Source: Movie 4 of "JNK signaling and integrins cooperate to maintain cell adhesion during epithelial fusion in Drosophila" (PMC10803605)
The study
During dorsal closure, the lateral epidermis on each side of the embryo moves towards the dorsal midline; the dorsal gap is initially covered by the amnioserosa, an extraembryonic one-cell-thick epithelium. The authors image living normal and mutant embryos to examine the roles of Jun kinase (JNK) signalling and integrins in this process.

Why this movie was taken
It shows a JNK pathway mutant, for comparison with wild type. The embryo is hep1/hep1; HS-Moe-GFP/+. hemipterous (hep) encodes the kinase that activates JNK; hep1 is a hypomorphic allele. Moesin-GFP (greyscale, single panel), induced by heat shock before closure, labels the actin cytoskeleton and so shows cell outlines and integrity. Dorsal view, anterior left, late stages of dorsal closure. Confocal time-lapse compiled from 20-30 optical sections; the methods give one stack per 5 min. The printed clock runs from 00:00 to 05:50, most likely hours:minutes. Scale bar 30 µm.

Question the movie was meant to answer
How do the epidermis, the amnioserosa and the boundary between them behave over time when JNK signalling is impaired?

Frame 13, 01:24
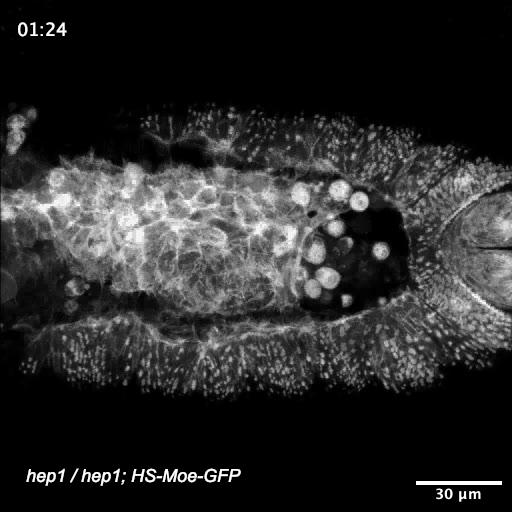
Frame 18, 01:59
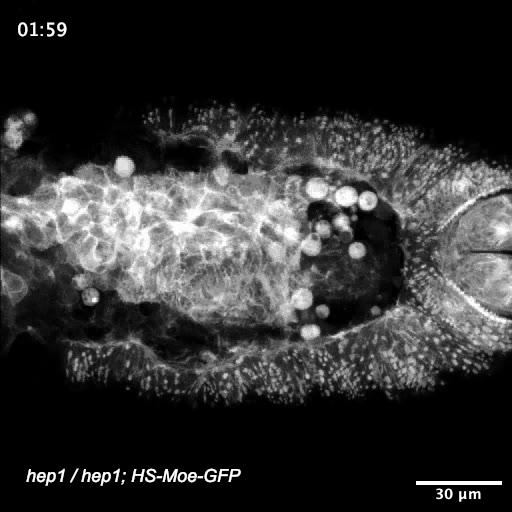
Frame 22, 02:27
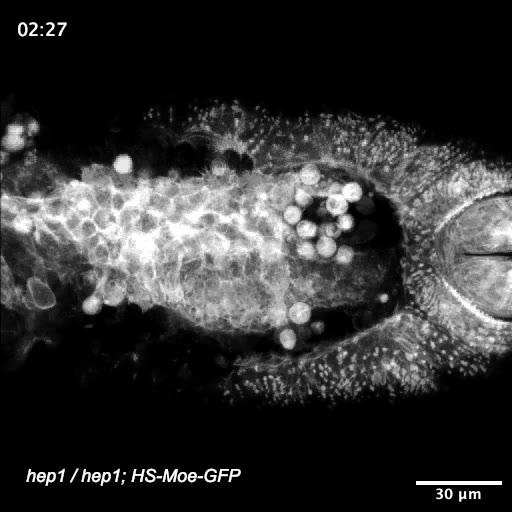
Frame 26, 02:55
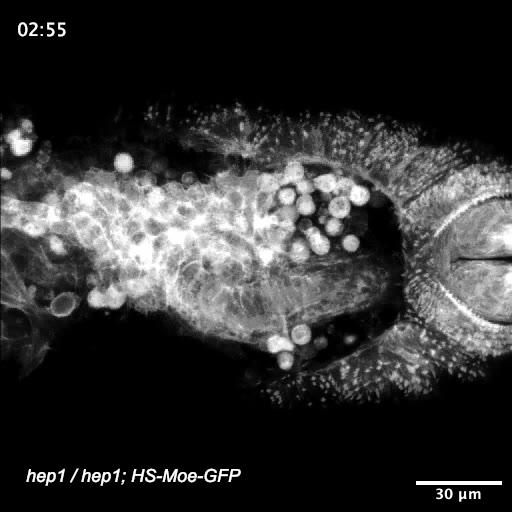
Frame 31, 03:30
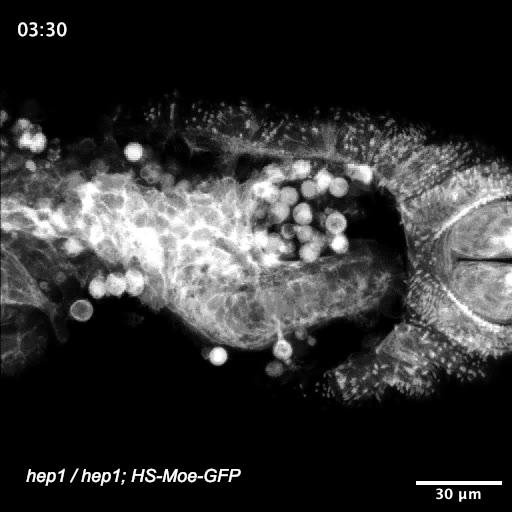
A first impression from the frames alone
Shed cells stay round, bright and whole for hours, with little sign of apoptotic fragmentation. Seen: a cell bulges from the central mass at 01:24, is almost free by 01:45, and what looks like the same cell can be followed in the gap to about 04:54. It stays smooth, bright and similar in size. Most hole cells likewise show no obvious blebbing or breakup. Known: the legend describes apoptosis, and dying amnioserosa cells normally fragment or are engulfed. Inference: loss of adhesion and rounding may come well before death, or death may be stalled, or clearance by hemocytes may be poor. Moesin-GFP alone cannot report death.

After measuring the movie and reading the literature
One shed amnioserosa cell stays whole after detaching
In one fly embryo with weak JNK signalling, a cell shed from the tearing dorsal membrane was followed as a single intact sphere for at least an hour and other shed cells looked similar for shorter spans, but the movie cannot say whether they were alive, dying or dead.

The tests that would settle this, a live caspase sensor, a membrane dye and a hemocyte marker, cannot be run on this movie. Cause of rounding, time of death and clearance are untested. What follows is morphology in one embryo.

When JNK signalling fails, the amnioserosa tears from the epidermis and falls apart into round cells, which the paper calls anoikis. The first reader saw one such cell stay whole for hours. That cell is real. It bulges from the mass at frames 12-15, rests on its edge, hangs by a thin tether at frames 28-29, then lies free. It was linked in 32 of 32 steps (frames 13-45) with no rival nearby, and shows no blebs or fragments. It is not constant: diameter falls from about 6.5 to 5.8 um, and its brightness partly follows the whole image.

The wider claim is weaker. My 31 long tracks were selected for persistence, and only 10 had neither a gap nor an ambiguous link. In cohorts taken regardless of fate, 3 of 6 and 7 of 15 cells were still linked eight frames later. Most losses leave whole round cells at the spot, so linking failed; two may be break-up. Buds, crescents and ghost-like rings also occur.

The clock is uncertain. Frames 2-7 are duplicates; the printed interval is 7 min, Methods say 5, and Fig S1 ages suggest 2-3 by eye. 'Hours' may be little over one hour for the focal cell, and eight frames may be 20 min. Marker matters too: with LifeAct, shed cells look mottled in hep1 and lobed in mys1, and intensity variation follows marker rather than genotype. My sub-peak score failed on the lobed cells and proves nothing. So smoothness cannot be credited to loss of hep.

The focal cell outlasts the up-to-30-min course from caspase onset to fragmentation in normal amnioserosa delamination (PMC12402285). It may still have had active caspase: it shrinks, and the authors find Dcp1 in mys1. Rounding alone need not mean death, since EGFR mutants shed non-apoptotic cells.

The source shows these cells in Fig S1, writes in Fig 3 that they 'round up and eventually die', and says the order of detachment and death 'remains to be clarified'. What is left as new is a lifetime for one cell and incomplete cohort counts: a small addition to a question the authors raised.

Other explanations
1. Already apoptotic at detachment, corpses retained. For: authors' anoikis label and Dcp1 in mys1; focal shrinkage; ghosts and buds. Against: no caspase image of hep1 in the figures opened; S3 is a fixed mys1 embryo. About 0.4; not distinguishable here.
2. Marker or projection effect. For: LifeAct shed cells are mottled or lobed in both hep1 and mys1; intensity CV 0.16-0.20 for hep1 Moe-GFP, 0.33 for hep1 LifeAct, 0.32-0.37 for mys1 LifeAct, so CV follows marker and not genotype; mys1 HS-Moe-GFP also shows round bright bodies (Fig 1F). Against: outer lobes as large as in mys1 should show with Moe-GFP, and small buds do; rounded cells also appear by P-Tyr in fixed hep1 and mys1 (Fig 3B, C). About 0.4 as a contributor, not exclusive.
3. A succession of different cells. Focal cell: 32 of 32 links unambiguous but projected and blurred at frame 27; about 0.05. Real concern for the 11 of 31 tracks with ambiguous links.
4. Hemocytes or other cells. For: vacuolated cells in the hole at frame 1. Against: the focal cell is seen leaving the mass. Focal cell 0.05; hole cells possible.
5. Hep/JNK-specific stalling of death. No support separate from marker; about 0.08.
6. Duplicated frames: explain frames 2-7 only.

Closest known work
Nearest: PMC10803605 (source, opened). Same experiment; cells round up, 'eventually die', order left open. Left as new: a lifetime for one shed cell (32 frames) and partial cohort counts.
PMC12402285 (passages opened): caspase sensor in normally delaminating amnioserosa cells, active from constriction until after ingression and fragmentation, up to 30 min; death inhibitors prevent delamination. Differs: inward delamination from intact tissue, no JNK loss.
PMC10108703 (passages opened): EGFR mutant embryos shed rounded apoptotic and non-apoptotic cells; amnioserosa first to lose continuity. Differs: pathway, stage; apoptosis is required for disintegration.
PMC3722180 (passages opened): dorsal closure failure; nothing on shed-cell fate in what was returned.
Bahri et al. 2010 and Reed et al. 2004: cited by the source, not opened.

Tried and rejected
- Sub-peak count as a fragmentation score failed its positive control: mys1, visibly lobed, scored like hep1 (mean 2.4 against 2.2-2.4). It is not evidence of no fragmentation.
- Intensity CV separated the movies but follows marker, not genotype.
- My first version claimed 0.85 for 'most shed cells'. The 31 tracks were selected for lasting, and unselected cohorts gave 3 of 6 and 7 of 15 at 8 frames, so the claim was narrowed.
- General shrinkage: not found (median ratio 0.97), although 9 of 31 shrink and the focal cell does.
- Pale rings as proof of lysis: rejected, focus not excluded.

